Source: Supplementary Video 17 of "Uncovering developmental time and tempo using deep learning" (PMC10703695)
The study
The authors train a neural network (Twin Network) on images of normally developing embryos. It scores how alike two embryo images are (cosine similarity φ; 1 is the most alike). They use it to stage embryos and to compare treated with untreated ones.

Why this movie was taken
It is one of a set comparing untreated zebrafish embryos with embryos whose BMP signalling is reduced to different degrees. Here the embryos were treated with a small-molecule BMP inhibitor and belong to class C3, an intermediate grade on a published severity scale (C2 to C5). Left: mean similarity of the treated group to the untreated reference group against time in minutes (green line; pale envelope is the s.d.); a moving red dashed line marks the current time. Middle: one untreated embryo. Right: one treated embryo, labelled "−BMP (C3)". Images are greyscale, with no fluorescent marker. Stated interval 2 min, from 2.0 to 26.0 hours post-fertilization; plot time 0 is the start of imaging. Scale bars 500 µm.

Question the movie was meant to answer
Does the treated embryo's appearance differ from the untreated one over the first day, and if so when and how?

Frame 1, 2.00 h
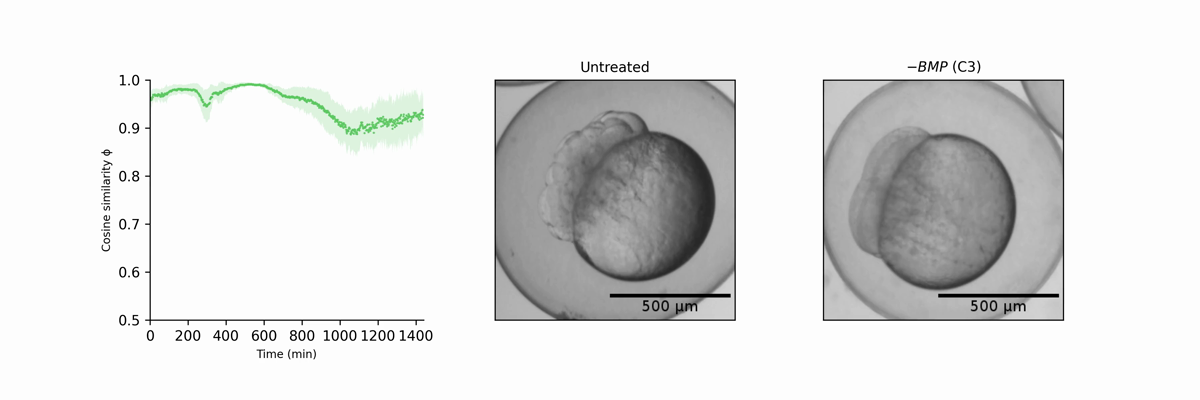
Each embryo is a cap of dividing cells, the blastoderm, sitting on a single large yolk inside its transparent chorion. Cleavage divides the cap without growth and runs on maternal mRNA and protein; in zebrafish generally, broad zygotic transcription begins around 3 h. BMP ligands then signal through receptors and phosphorylated Smad1/5, while dorsal antagonists such as Chordin restrict them, leaving a gradient that is highest ventrally. High signalling specifies ventral fates, including blood and much of the tail, and low signalling permits dorsal fates such as notochord and neural tissue. The inhibitor should therefore expand dorsal tissue at the expense of ventral tissue, and the movie asks when that becomes visible.

Both embryos are now in cleavage, with the cap perched on an uncovered yolk. The untreated blastomeres are large and bulge individually, whereas the treated cap has a smoother outline. That difference probably reflects cell-cycle phase, a slight offset in stage, or viewing angle, since the BMP gradient has yet to form. The group similarity near 0.97 at the start of the plot also argues against an early defect. Neither embryo yet shows a visible dorsoventral axis, so patterning cannot be judged from shape.

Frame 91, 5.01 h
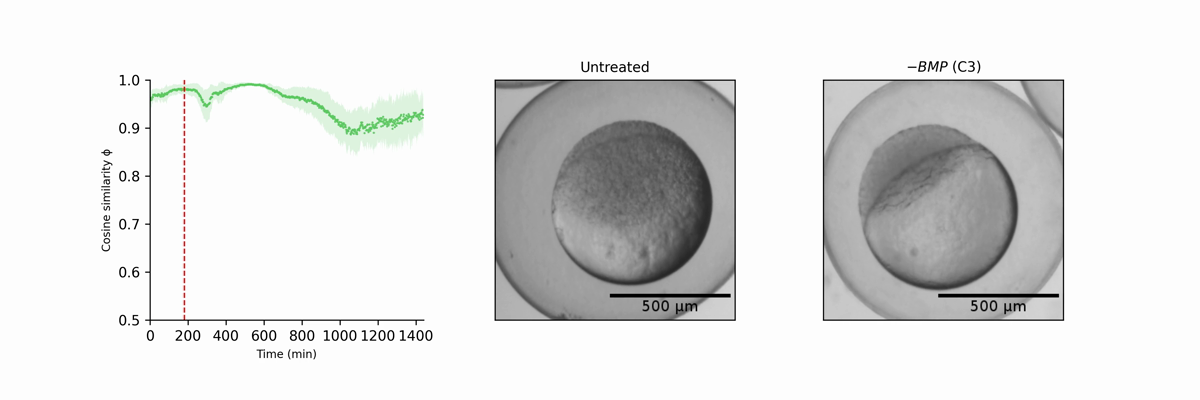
Both embryos have gone from cleavage through the blastula stage into early epiboly. Successive divisions cut the blastomeres into cells too small to see singly, so the caps become smooth mounds by about 3.5 to 4 h. Each cap then flattens and merges with the yolk into a nearly continuous sphere, as the untreated blastoderm margin advances over the yolk. In zebrafish generally, the yolk domes upward, deep cells intercalate radially, and the enveloping layer and yolk syncytial layer spread, thinning the blastoderm.

The treated embryo still has larger blastomeres at 3 h, which favours the earlier suggestion of a slight stage offset, probably unrelated to BMP. Its cap also looks less extended at 5 h, but the untreated margin is tilted toward the viewer, so coverage is hard to compare. Zygotic BMP signalling is probably already being blocked, yet fates can change before shape does. Group similarity near 0.98 fits this: no distinct patterning defect is visible.

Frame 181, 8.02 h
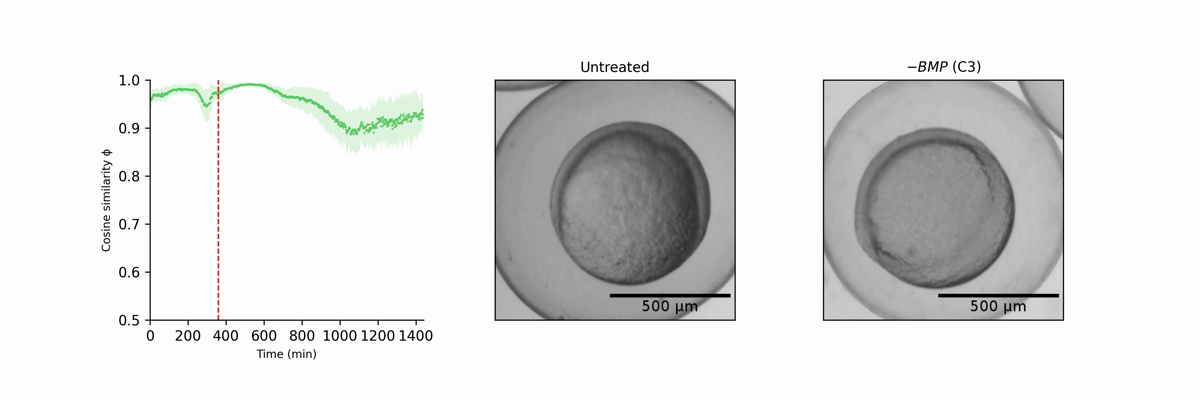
Both embryos have begun gastrulating: a thickened rim of cells, the germ ring, has formed at the blastoderm margin. In zebrafish generally, Nodal-dependent mesendoderm turns inward at the margin while epiboly continues, so BMP inhibition should not prevent this step. Blastoderm fills the whole visible disc of the untreated embryo by about 6 h, when epiboly is normally only half done, so the animal pole has probably rolled toward the viewer and the yolk is not yet covered. The ring is distinct in the untreated embryo by 6.5 h but only faint at 7 h and clear by 7.5 h in the treated one. This supports the stage offset suggested earlier, though tilt could contribute.

A local thickening on one side of the untreated ring at 7 h is probably the shield, the dorsal organizer. The treated rim also becomes uneven by 8 h, but its shield cannot be identified with confidence.

Group similarity dips to about 0.95 at 6.9 h, then recovers to about 0.97. The study's Shh-inhibited group dips at the same moment, so mismatched timing or view during rapid ring formation probably explains much of it. The dip is deeper in the more severe BMP classes, however, so some early effect of the inhibitor cannot be excluded.

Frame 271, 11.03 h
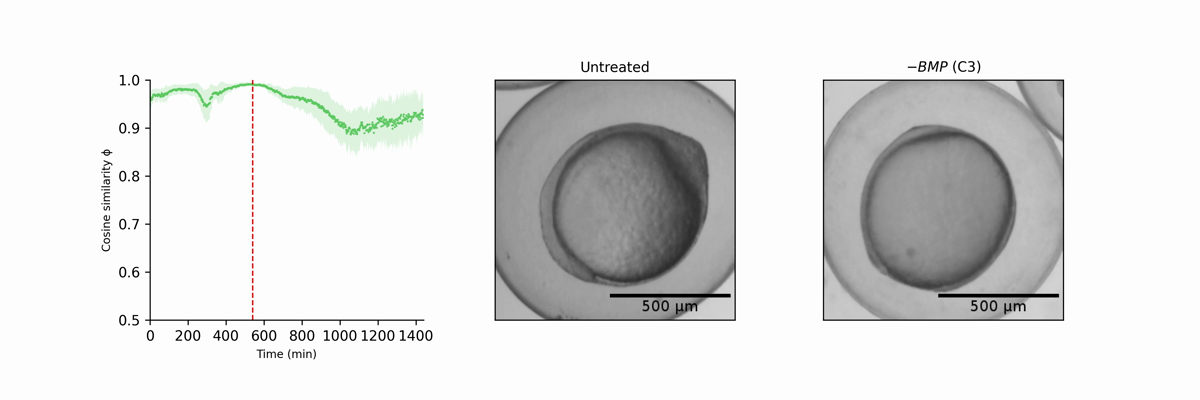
Both embryos are finishing gastrulation and starting to build a body axis. The coarse, uneven cell layer along the untreated rim smooths out by about 9 h, and the treated one by about 10 to 10.5 h, probably as the margin closes over the yolk or rotates out of view. The later treated timing again fits a stage offset.

The untreated axis then comes into profile: the outline is nearly round at 10 h, bulges on one side by 10.5 h, and by 11 h carries a large prominence plus a thick crescent opposite. These are probably the head rudiment and tail bud, though I cannot say which is which. Both appear within about half an hour, so the embryo probably rolls into side view as the axis thickens. In zebrafish generally, convergence and extension pack cells toward the dorsal midline and lengthen it.

The treated embryo has only low swellings. Reduced BMP can disturb convergence, and strongly dorsalized embryos become oval, but this one is not clearly so. Delay or viewing angle could explain the contrast, especially since group similarity peaks near 0.99. Normal-looking shape still does not establish normal fates.

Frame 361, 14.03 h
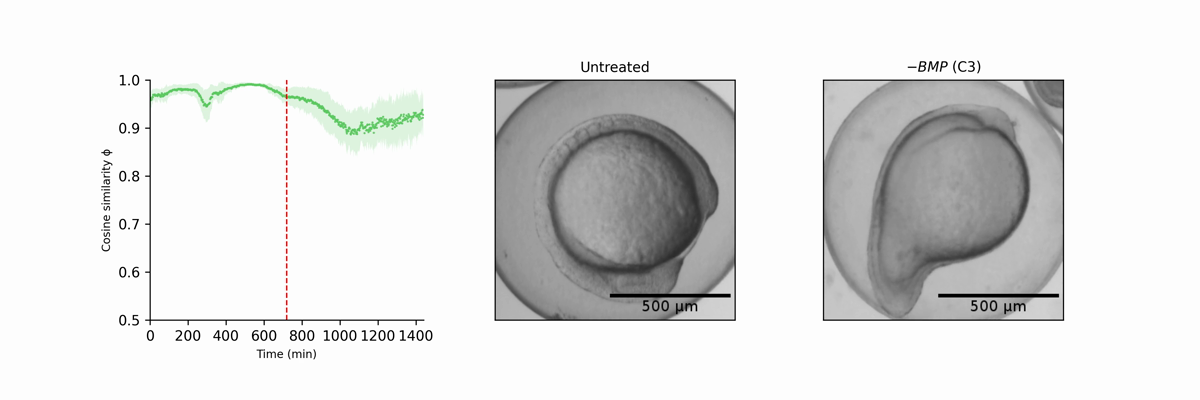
Both embryos are elongating, but the treated one now has a clear shape defect. In the untreated embryo, somites appear along the trunk by about 13 h while the yolk stays nearly round. They link the two ends seen earlier, and these can now be told apart. The swelling below the yolk broadens and holds a faint inner oval by 14 h, probably the eye primordium, so it is probably the head. The earlier large prominence shrinks to a rounded bulge that starts to lift from the yolk, so it is probably the tail bud.

The treated embryo turns oval from about 11.4 h: its length-to-width ratio rises from about 1.07 at 11 h to 1.24 by 11.7 h. One flank of its yolk then turns concave, and by 14 h its posterior end projects from a pear-shaped yolk. The untreated embryo shows no such stage, so delay alone no longer explains the contrast. An elongated animal-vegetal axis is a known sign of dorsalization (PMC10001940). Low BMP generally widens dorsal and paraxial tissue and misdirects convergence; extension and constriction by this tissue probably deform the yolk here, though no somites are resolvable to confirm it.

Group similarity begins falling near 12 h, reaching about 0.965, so visible divergence follows the time of BMP patterning by hours.

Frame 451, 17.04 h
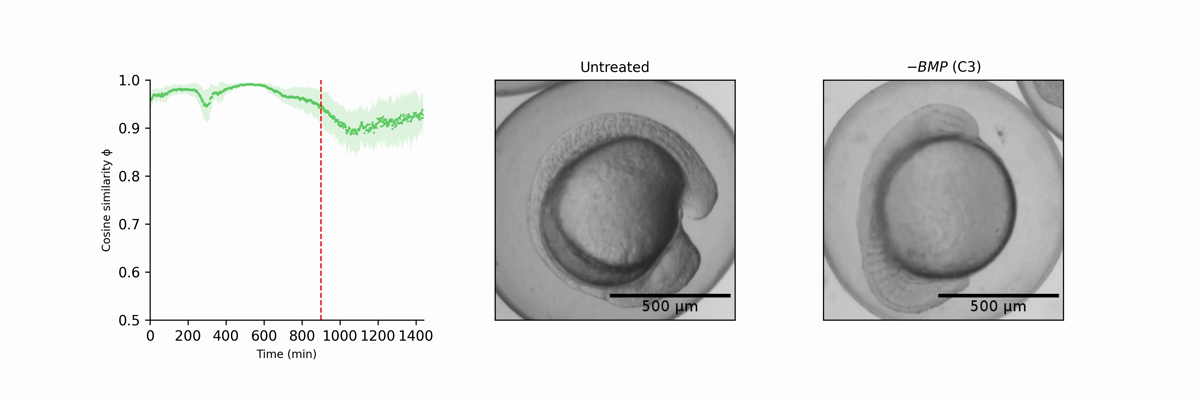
The untreated embryo is now freeing its tail from the yolk. The oval eye primordium becomes clear in the head swelling, while the opposite bulge lifts away and curls out as a rounded tail bud. Somites extend toward the bud, as expected when tail progenitors feed presomitic mesoderm, and the yolk indents beneath the tail.

The treated tail end instead curls under. At 14 h its projection still holds yolk; by about 15 h that yolk has drawn back into a rounding sphere and the tip has bent into a short hook, which then closes against the yolk as a broad whorl. This embryo segments too: stripes, probably somite boundaries, appear in the projection by about 15.5 h, so the segmentation machinery still works. Near 17 h it rolls into side view, where the stripes fan out around the sharp bend and the end looks blunt. The tail is therefore probably short and wound against the yolk, and part of it may be hidden. Low BMP probably depletes ventral tail progenitors and misdirects extension.

Group similarity drops faster after about 16 h, to roughly 0.945, matching the time when tail outgrowth separates these two embryos.

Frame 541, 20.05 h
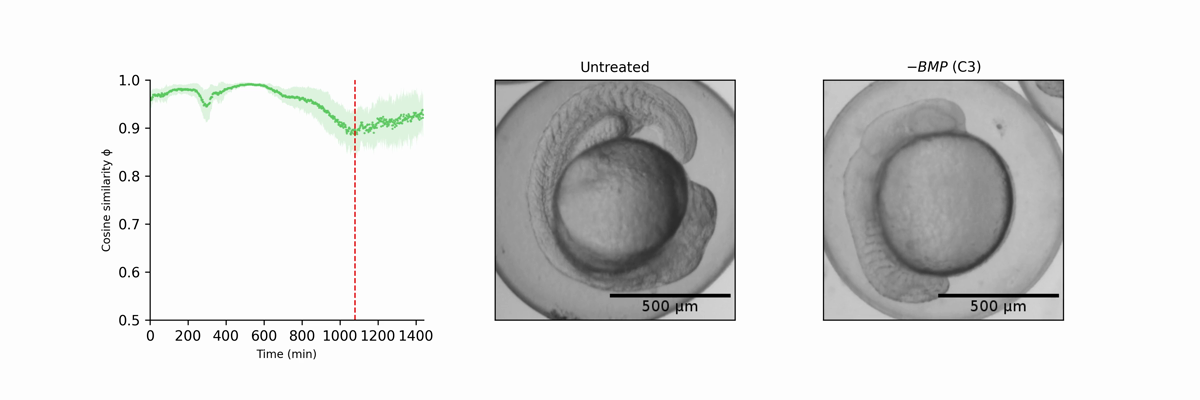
The untreated embryo is lengthening its tail and remodelling its yolk, while the treated one segments without doing either. Between about 17.5 and 19.5 h, the untreated posterior yolk narrows into a finger under the trunk, the yolk extension, as the tail lifts clear. Its somites become chevron-shaped, and lengthwise bands in the tail are probably notochord and neural tube. The embryo then turns abruptly between 19.5 and 20 h; early muscle contractions, which begin around 17 h in zebrafish generally, could be responsible.

The treated yolk stays a sphere, and its blunt, striped posterior end only curls closely around it. A smooth oval in the opposite swelling is probably the eye, so the head is forming. Its view barely changes, making a hidden long tail less likely. Low BMP probably leaves too few ventral and tail progenitors, and misdirected convergence leaves the yolk unconstricted.

Group similarity falls to its low of about 0.89 as these differences peak, though the wider spread shows treated embryos vary.

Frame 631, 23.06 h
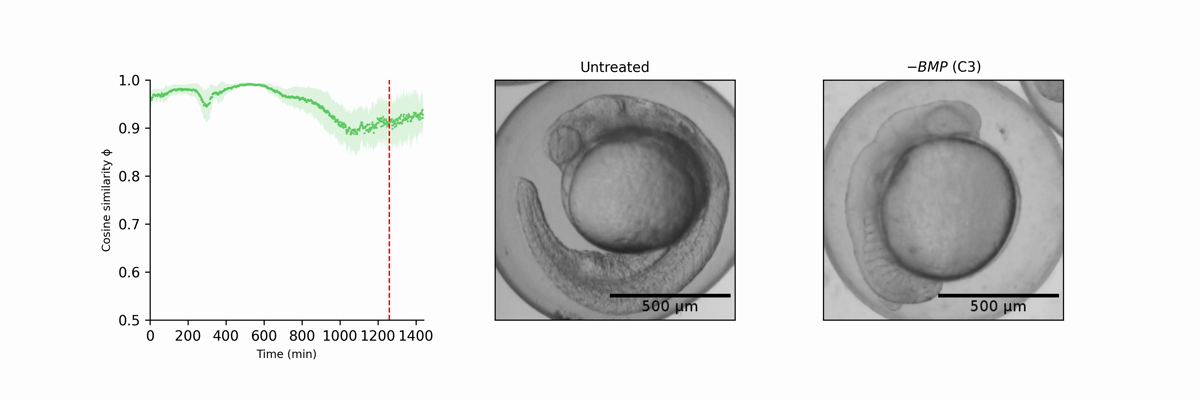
The untreated embryo is lengthening and narrowing its tail while turning repeatedly inside the chorion. It changes orientation several times after 20 h, which strengthens the earlier suggestion of muscle contractions, probably spontaneous coiling driven by early motor circuits. The tail end, still broad and rounded at 20.5 h, is slender and tapered by 22.5 h, as expected when progenitors are used up in extending the axis. An inner ring in the eye by 23 h is probably the lens, and a notch behind it probably marks a brain fold.

The treated embryo builds a more distinct eye by about 22 to 23 h, so head development continues under low BMP. It keeps its somites, blunt posterior end and round yolk, and never turns. Its short trunk may give too little leverage, or its muscle or motor circuits may be impaired.

Group similarity recovers only to about 0.91, with noisier values. This embryo shows no rescue of its tail; changing orientations among the reference embryos may affect the score.

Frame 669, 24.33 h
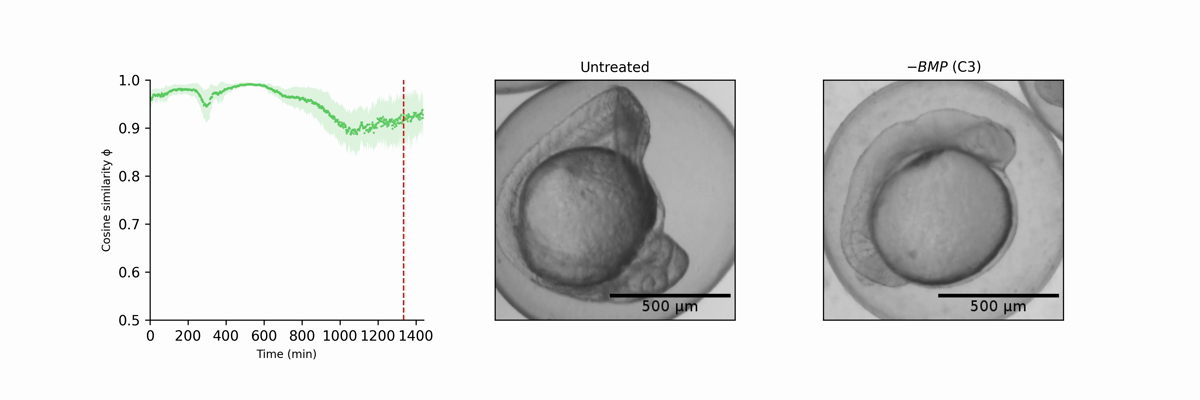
The untreated embryo keeps flexing and turning, now with a sharp bend in its tail. It changes pose in nearly every sample, returns to nearly the same pose at 23.9 and 24.1 h after bending in between, then appears with its tail folded and foreshortened at 24.3 h. Spontaneous coils generally last about a second, so 2-min sampling catches poses rather than movements. When it lies side-on, its chevron somites, tapered tail and finger-like yolk extension are clear.

The treated embryo also moves. Between 23.1 and 23.5 h its head and posterior end rotate together around the yolk, which could be passive rolling. At 24.20 h only the posterior end deforms: the yolk buckles beside it and a short rounded knob swings out, while the eye and most of the yolk hold still; by 24.26 h the end is back. This brief, local, reversible change probably reflects contraction of its segmented muscle. The knob may be the tip of the short, wound tail. The yolk also peaks under the trunk, perhaps from the new tilt or tissue pulling. The posterior end remains blunt, without a long free tail or yolk extension.

Group similarity edges to about 0.92, without visible tail rescue here.

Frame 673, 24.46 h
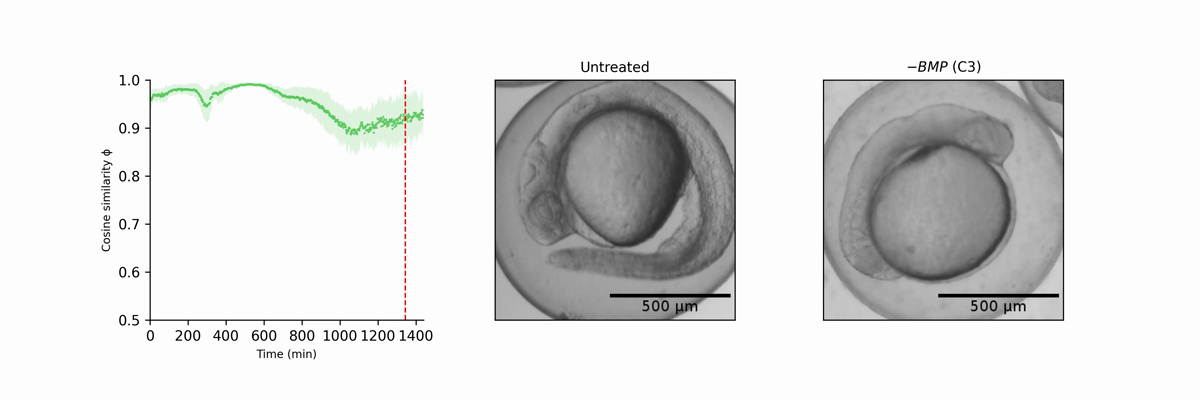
The untreated embryo rolls from its folded pose to lie side-on, then partly unbends its tail. By 24.4 h its head has moved to the other side of the yolk and its tail is sharply bent beneath it; the tail then straightens, and the pose differs only modestly by 24.46 h. Head to tail runs the same way round as before, so the embryo has slid around the chorion rather than turned over. This fits a coil followed by relaxation, which 2-min sampling cannot resolve. The yolk outline tapers as the pose changes, perhaps because the bending trunk presses on it.

The side view shows how far its organs have formed: a lens lies within the eye, a small oval beside the hindbrain is probably the ear vesicle, and a thin-walled space between head and yolk is probably where the heart is forming, though no beat can be judged.

The treated embryo only rocks slightly. Its striped posterior end remains short and pressed against the yolk, with no long free tail. Group similarity stays near 0.92, so the tail defect persists although head development continues.

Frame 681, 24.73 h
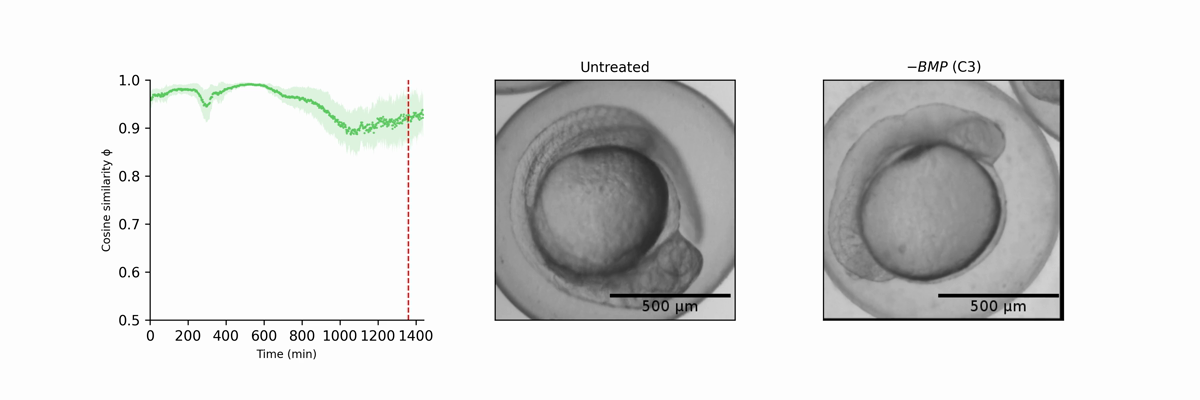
The untreated embryo turns twice inside the chorion and then nearly holds its new pose, the same pattern of brief coiling separated by rest. At 24.53 h its head lies on the opposite side of the yolk with the tail doubled forward; by 24.60 h it has turned again, and afterwards it only rolls slightly while its tail swings closer to the head. Head to tail still runs the same way round, so these are turns along the chorion rather than flips. The yolk, tapered in the last pose, is round again within minutes, which fits a soft yolk pressed by the trunk or seen from another angle, rather than lasting remodelling. The turned head shows two overlapping rounded outlines, probably both eyes, and the thin-walled tissue between head and yolk, the likely heart region, remains visible.

The treated embryo shows no clear movement of its own: its small displacement is shared by the chorion and comes with blank image borders, so it is a field shift. Its eye, round yolk and short, striped posterior end persist without a long free tail. Group similarity stays near 0.92, so the posterior defect remains while the reference embryo's pose keeps changing, which probably adds scatter to the score.

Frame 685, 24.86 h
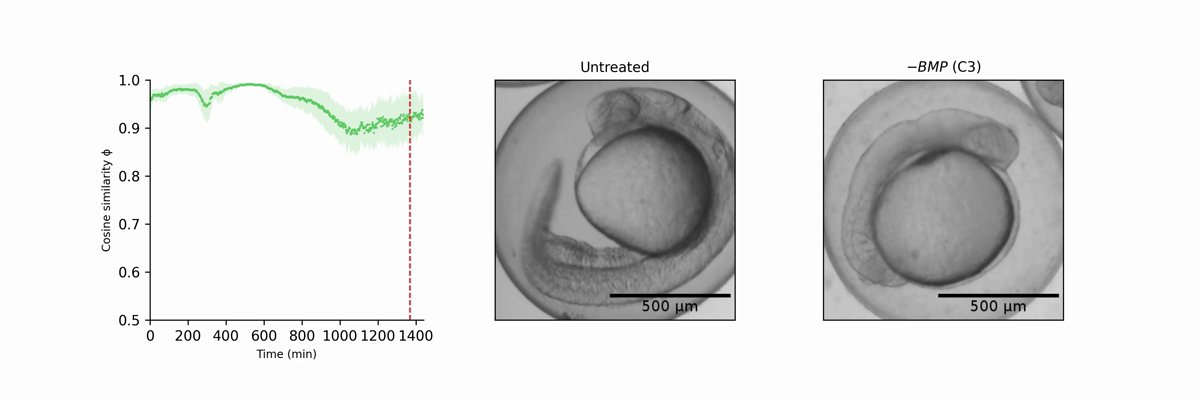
The untreated embryo coils twice in quick succession and then rests, adding to the evidence for intermittent coiling driven by early motor circuits. At 24.80 h its tail is bent and foreshortened beside the yolk while the head shows both eyes. By 24.83 h it has swung about a third of the way around the chorion, without turning over, and lies side-on with the tail folded forward below the yolk; it barely moves by 24.86 h.

In this view the lens, brain folds and probable ear vesicle are visible, and the granular tissue under the trunk is probably the yolk extension. The yolk is tapered again toward the likely heart region, as in the previous side-on pose. Open space separates the tail from the yolk there, so direct tail pressure is unlikely; viewing angle or trunk tension fits better.

The treated embryo only returns with its chorion as the field shift reverses. Its eye, striped blunt posterior end and round yolk without an extension are unchanged. Group similarity stays near 0.92.

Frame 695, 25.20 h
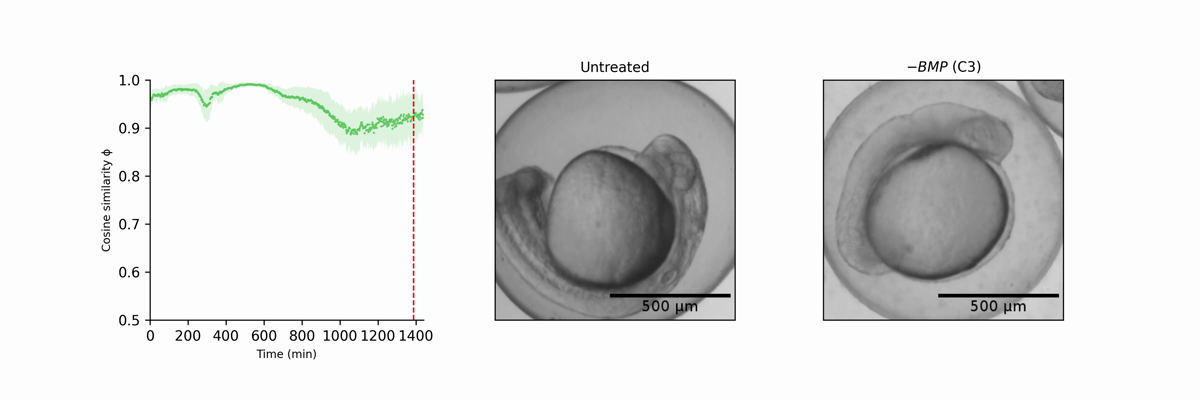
The untreated embryo keeps coiling and now folds its tail across the yolk until the tip reaches the eye. It takes this pose at 24.93 h, has swung around by 25.00 h, is back in nearly the same pose by 25.13 h, and has its head on the other side of the yolk at 25.20 h. Head to tail runs the same way round throughout, so it turns along the chorion rather than flipping. Such returns fit repeated contractions of a long trunk confined by the chorion, which probably favours a few resting positions. Two small dark spots inside the oval beside the hindbrain are probably otoliths, strengthening its identification as the ear vesicle. The yolk looks round while the tail lies across it, so viewing angle explains the earlier taper better than tail pressure.

The treated embryo moves its posterior end again. At 25.06 and 25.13 h that end is displaced out of focus with the short knob projecting, while the eye and yolk hold their places; by 25.20 h it has largely swung back. This repeats the local deformation of 24.20 h and again favours weak tail contraction over rolling. It shows no long free tail or yolk extension. Group similarity stays near 0.92, with no sign of posterior rescue here.

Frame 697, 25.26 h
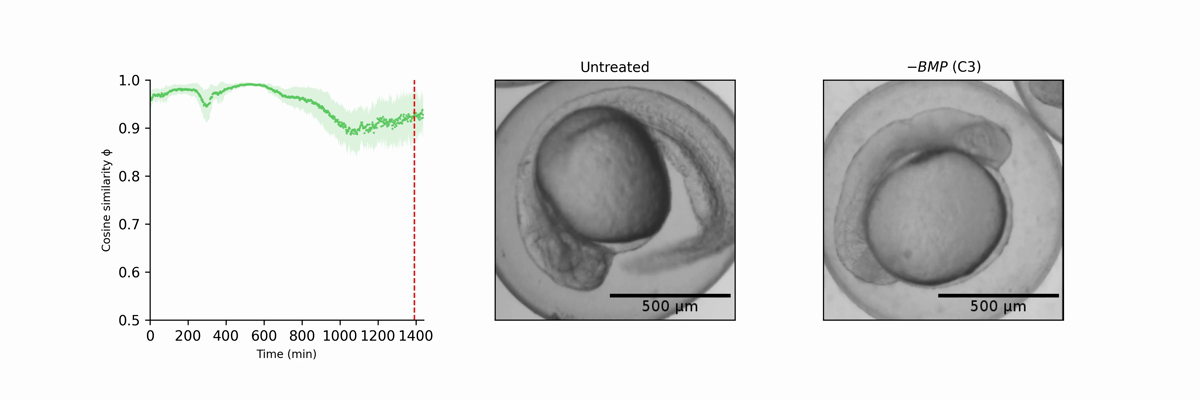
The untreated embryo makes another fast turn and then rests, as expected of intermittent coiling. Between 25.20 and 25.23 h its head swings to the opposite side of the yolk, and it nearly holds that pose at 25.26 h. Its long trunk now arches around the yolk, and the tail doubles forward until the tip lies close to the head. The tip is blurred in this held pose, so it is probably out of the focal plane rather than moving. The side-on trunk shows the yolk extension clearly as a granular strip along its ventral side, and the thin-walled probable heart region spans the gap between head and yolk.

The treated posterior end completes its return to the resting outline, exposing its blunt, striped tissue beside the yolk. The eye and yolk again nearly keep their places, so relaxation after the preceding tail movement fits better than a whole-body roll. It still has no long free tail or yolk extension, consistent with lasting loss of posterior outgrowth after early BMP inhibition. Group similarity stays near 0.92.

